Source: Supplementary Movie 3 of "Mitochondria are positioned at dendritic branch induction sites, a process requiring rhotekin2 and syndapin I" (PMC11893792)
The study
The authors use cultured rat hippocampal neurons to ask how mitochondria are distributed while dendrites grow, and whether two proteins, rhotekin2 and syndapin I, are involved. They knock these down by RNAi and film living neurons.

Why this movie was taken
It is the control example (scrambled RNAi) for comparison with a syndapin I RNAi neuron. A stretch of dendrite is shown at 7 days in culture; the neuron was transfected at day 4. Red is farnesylated mCherry, which marks the plasma membrane of the transfected cell. White is MitoTracker, which stains mitochondria in all cells, so white signal outside the red may belong to untransfected neighbours. For a 2 min analysed period, mitochondria are also drawn as reconstructed spots with coloured trajectory lines. These are software overlays. Spinning disc z-stacks were recorded every 10 s and animated in Imaris at 24 frames/s, so many frames repeat or look alike. The meaning of the white dot, the '2' and the bottom slider is not certain. No readable clock; scale not known.

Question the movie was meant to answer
Where are mitochondria, and how do they move, relative to the shape of the dendrite over time?

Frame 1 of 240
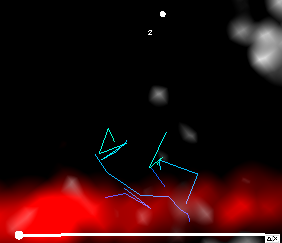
This is a stretch of dendrite from a young rat hippocampal neuron, still building its arbor at day 7. Its plasma membrane carries farnesylated mCherry, and MitoTracker shows its mitochondria, which supply ATP and buffer calcium. In dendrites generally, kinesin and dynein haul mitochondria along microtubules of mixed polarity, so reversals and pauses are normal, while actin and other anchors can hold them in place. Syndapin I is known from other work as a membrane-shaping F-BAR protein that also engages the actin machinery. This scrambled-RNAi control should retain both it and rhotekin2, so it gives the baseline for asking whether mitochondria position themselves where the dendrite changes shape.

At the start, the dendrite is a continuous shaft, with a strong membrane signal on one side that may mark a thicker region or a fold. Several small, separate mitochondria overlie the shaft, some near its edge. No side branch is evident. The large mitochondrial cluster away from the shaft, and probably the isolated spots beside it, belong to untransfected neighbours. The drawn trajectories cover other time points, so they show no movement yet; some extend beyond the present membrane, which could mean a protrusion forms there or that neighbouring mitochondria were tracked.

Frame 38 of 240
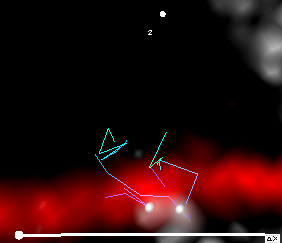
The dendrite's mitochondria redistribute within a few 10 s stacks, each differently. One travels along the shaft toward the middle, another moves from the interior to the dendrite's edge, and a third shifts only slightly near the opposite edge. Such a mix suggests motor-driven runs alongside tethering, though 10 s sampling makes the links between positions uncertain. By the end, the edge mitochondrion is no longer detected there. It may have left, changed focal depth or dropped below detection. The other two lie close together, but signal just beyond the shaft could include a neighbour's mitochondria.

The dendrite also changes shape: its middle now extends into space that was empty, and a faint membrane bulge appears beside it. This could be early protrusion, probably actin-driven, but is not yet a branch. The strong membrane signal has faded at its original site and appeared near the middle, so a fixed thick region now seems unlikely. Mitochondria and membrane change near each other, but the order does not show which leads.

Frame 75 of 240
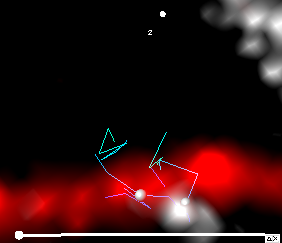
One mitochondrion now makes a directed run: it leaves the dendrite's edge, enters the shaft, then travels along it over two successive positions without reversing. It covers well under one shaft width per 10 s. If the shaft is about 1 µm wide, that is far below the mean of 0.43 µm/s reported for moving mitochondria in young hippocampal dendrites (PMC5400476). A slow or interrupted motor run fits, but two steps do not exclude drift, and it set out from MitoTracker signal that may partly belong to a neighbour. Its companion reverses: having travelled along the shaft toward the first, it now leaves the edge, goes back the way it came and drops out of detection, so neighbouring mitochondria are controlled individually. A different mitochondrion is newly tracked at the edge, beside an intense MitoTracker patch that extends past the membrane.

The membrane bulge enlarges into a clear lobe and then is no longer distinct, while a strong membrane signal appears near its base. The lobe may have retracted and piled up membrane, or tilted along the optical axis; either way it has not become a stable branch. No tracked mitochondrion entered it, so this short-lived protrusion apparently formed without one inside, although tracked ones lie across the shaft from it.

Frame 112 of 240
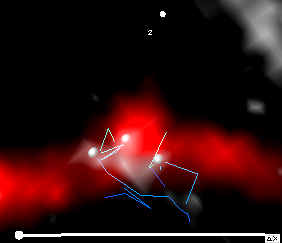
The dendrite now pushes out a broad, tapering protrusion, and mitochondria gather around its base. A faint bulge rises first, about half a shaft width to one side of where the protrusion then peaks, so it may be another short-lived attempt rather than the start of this one. By the end the membrane signal is intense at the protrusion, and an extended MitoTracker signal spans the shaft below it, the strongest there so far. One mitochondrion has left the lower edge, crossed the shaft and turned toward the base; a newly detected one sits at the protrusion's root. The third continues its run through this stretch and beyond without reversing, so not all stop there.

Mitochondria were already here beforehand: in every analysed stack so far, at least one tracked mitochondrion lay in the stretch of shaft that now forms the base, though different ones came and went. Arrival is therefore not timed to the outgrowth, and mitochondria could have supplied ATP and buffered calcium before it began; because the base is broad, chance presence is also possible. Actin assembly probably drives the outgrowth; in such neurons syndapin I gathers at branch sites up to 1 min before protrusion (PMC8282341). The shaft also bows toward the protrusion by nearly half its width in the last step, which accounts for much of the mitochondria's sideways displacement then, but not for their movement along the shaft.

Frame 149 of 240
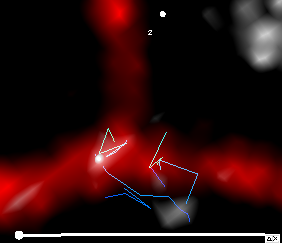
The dendrite's protrusion has now elongated into a side branch, while its detected mitochondria stay in the parent shaft. Most of the lengthening happens within a single 10 s step, by well over one shaft width. The strongest membrane signal moves outward from the root with the leading end, and the branch then extends beyond the field, leaving a dimmer stalk. This fits an enlarged, growth-cone-like tip advancing on actin assembly and added membrane, although the tip could also be tilted or folded.

A mitochondrion remains at the branch root. It takes two short steps along the shaft in one direction, each about a third of a shaft width, to the side of the root opposite its neighbour, and MitoTracker signal stays around it. It has not entered the branch or left the site, which is compatible with slow transport, a loose tether or sway of the shaft; from there it could supply ATP and buffer calcium for the outgrowth. The mitochondrion that had run past the root is no longer detected, leaving one at that corner. Another, farther along the shaft, shifts slightly and then drops out of tracking. No MitoTracker signal is evident in the visible stalk, so elongation apparently proceeds without a mitochondrion travelling into it.

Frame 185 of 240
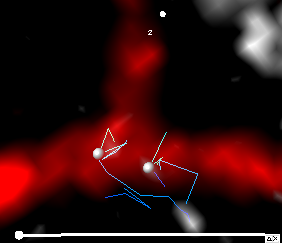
The dendrite keeps its side branch, and mitochondria now hold station on both sides of the branch root. The earlier root mitochondrion shifts toward the stalk and then returns almost to its starting point. A second is detected at the opposite corner, either new or the one lost there a step before, then drops back into the shaft. These short, reversing moves suggest local confinement, by tethering or opposed motors, rather than passage through the site, although with 10 s between stacks detection jitter and sway of the shaft must contribute. MitoTracker signal briefly broadens and tapers into the branch base before shrinking, so a mitochondrion may have probed the entrance, but no tracked one travels up the stalk.

The branch itself remodels: its base widens, and a membrane-rich swelling appears partway along it while the membrane beyond looks dimmer. That could be a growth-cone-like tip partly drawing back or a local thickening; membrane still reaches the field edge, so full retraction is not shown. The parent shaft also gains an intense membrane region to one side. An elongated MitoTracker signal lay in that stretch one stack earlier and is absent once the membrane signal rises, so a mitochondrion may have moved on or left focus. Spots are drawn only near the branch site, so the lack of tracked mitochondria there means little.

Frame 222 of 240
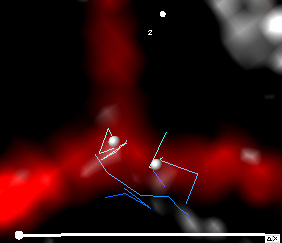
The branch keeps its mitochondria at the root, and one now probes the entrance more convincingly. The root mitochondrion moves up to the mouth of the stalk while a broad MitoTracker signal fills the base and tapers into the branch, then it turns back toward the shaft. The signal ends as a faint patch at the stalk base and an elongated one in the shaft; a mitochondrion may have stretched or divided, or two may have overlapped. Its neighbour across the root makes only a short out-and-back move, again fitting tethering or balanced motors. Neither tracked mitochondrion travels farther up the stalk.

The branch persists: its swelling is gone, leaving a more even stalk that leans to one side and still reaches the field edge. That argues against collapse, although whether the swelling advanced or dispersed is unclear. In the shaft, the membrane-rich region spreads toward the branch, and faint MitoTracker signal is again seen over it. Since mitochondrial signal was present there before the membrane enrichment too, its coming and going does not show which leads; drifting focus or passing mitochondria could explain it.

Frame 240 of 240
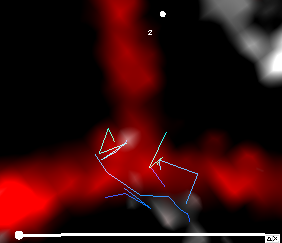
The dendrite ends the movie with its side branch intact and a mitochondrion still at the root. The MitoTracker signal there is now one compact patch at the mouth of the stalk, and the elongated signal in the shaft has gone. The two may have come together, or one may have left focus, so division is not supported. Both tracked spots disappear because the analysed period has ended, not because the mitochondria necessarily left; on the other side of the root, little MitoTracker signal remains to confirm that the second mitochondrion stayed.

The branch is still remodelling: its membrane signal rises along most of the visible stalk above a dimmer base, and the stalk leans slightly farther over. Small bulges appear along the neighbouring shaft, possibly actin-driven, and the shaft settles back from the branch side by about a fifth of its width, so the earlier bowing partly relaxes. The intense membrane region in the shaft persists after its faint MitoTracker signal is lost, so the enrichment does not need a detectable mitochondrion to last from one stack to the next.

Overall, this control dendrite kept mitochondria near the branch root during outgrowth, with none tracked far up the stalk. That fits local support, but does not prove they drive growth.

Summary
Growing dendrites extend protrusions, usually through actin assembly and membrane supply, while motors and anchors position the mitochondria that supply ATP and buffer calcium. This control dendrite began as an unbranched shaft containing scattered mitochondria (frame 1). The movie holds 15 separate stacks; spots are drawn in 13, matching an analysed window of −60 s to +60 s, with one stack before and one after. By frame 75 (−20 s), a short-lived lobe had come and gone and one mitochondrion was making a slow directed run along the shaft. At frame 112 (0 s), the shaft had bowed and extended a broad protrusion, with mitochondria around its base. Within the next 10 s it lengthened by more than a shaft width, and by frame 149 (+20 s) it was a side branch reaching beyond the field, with a mitochondrion at its root. From frame 185 (+40 s) to 240 (+70 s), the branch persisted and remodelled. Two tracked mitochondria made short, reversing moves around the root, one probing the entrance. At the end, MitoTracker remained at the branch mouth, and none was tracked far up the stalk.

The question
The movie answers this partly. In all 13 analysed stacks, before as well as after the protrusion appeared, at least one tracked mitochondrion lay along the shaft within about 0.6 shaft widths of the eventual branch axis. Before branching, different mitochondria came and went there: one ran about 2.5 shaft widths, nearly straight, through the site. From frame 112, one stayed for seven stacks, covering nearly three shaft widths of path but ending only about 0.3 from its start. So mitochondria were present at the site before outgrowth, and passage gave way to local confinement as the branch formed; the movie cannot say whether presence was needed. In the second control movie, MitoTracker signal likewise sits at the branch base from before outgrowth, whereas in the syndapin I RNAi example it stays well over a shaft width to one side while a branch still forms. Shaft bowing, 10 s sampling, lost tracks and neighbouring mitochondria limit the interpretation. Single examples cannot show causation or what rhotekin2 or syndapin I does.

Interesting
1. The root mitochondria probe the branch mouth but return (frames 185–222). The root may act as a docking site or barrier, perhaps because microtubules have not yet entered the stalk. In other dendrites, VAP helps tether mitochondria to actin (PMC10766606), and in retina mitochondria accumulate at branch points, though gradually (PMC4749546). Steps are below a shaft width per 10 s, so jitter contributes. Confidence is moderate for confinement, low for its cause. Faster imaging with microtubule and actin labels, plus local photoablation of a mitochondrion, would test this.

2. A membrane-rich swelling sits partway along the stalk at frame 185 and is gone by frame 222; at frame 240 membrane signal rises along most of the visible stalk. It could be a travelling actin wave, a membrane reserve or merely a fold or focus change. Confidence is low. Co-imaging LifeAct with a cytosolic volume marker would separate these.

3. A MitoTracker patch overlaps the shaft's edge early (frames 7–75) and stays roughly in place, outside the membrane, as the shaft bows away (frames 149–240). A neighbouring axon may touch the dendrite opposite the branch. The long run and one later track both start in or beside this patch, so they might include its mitochondria. Confidence is moderate that some signal is foreign, low for an axon. Transfected-cell-only mitochondrial labelling and a presynaptic marker would test it.

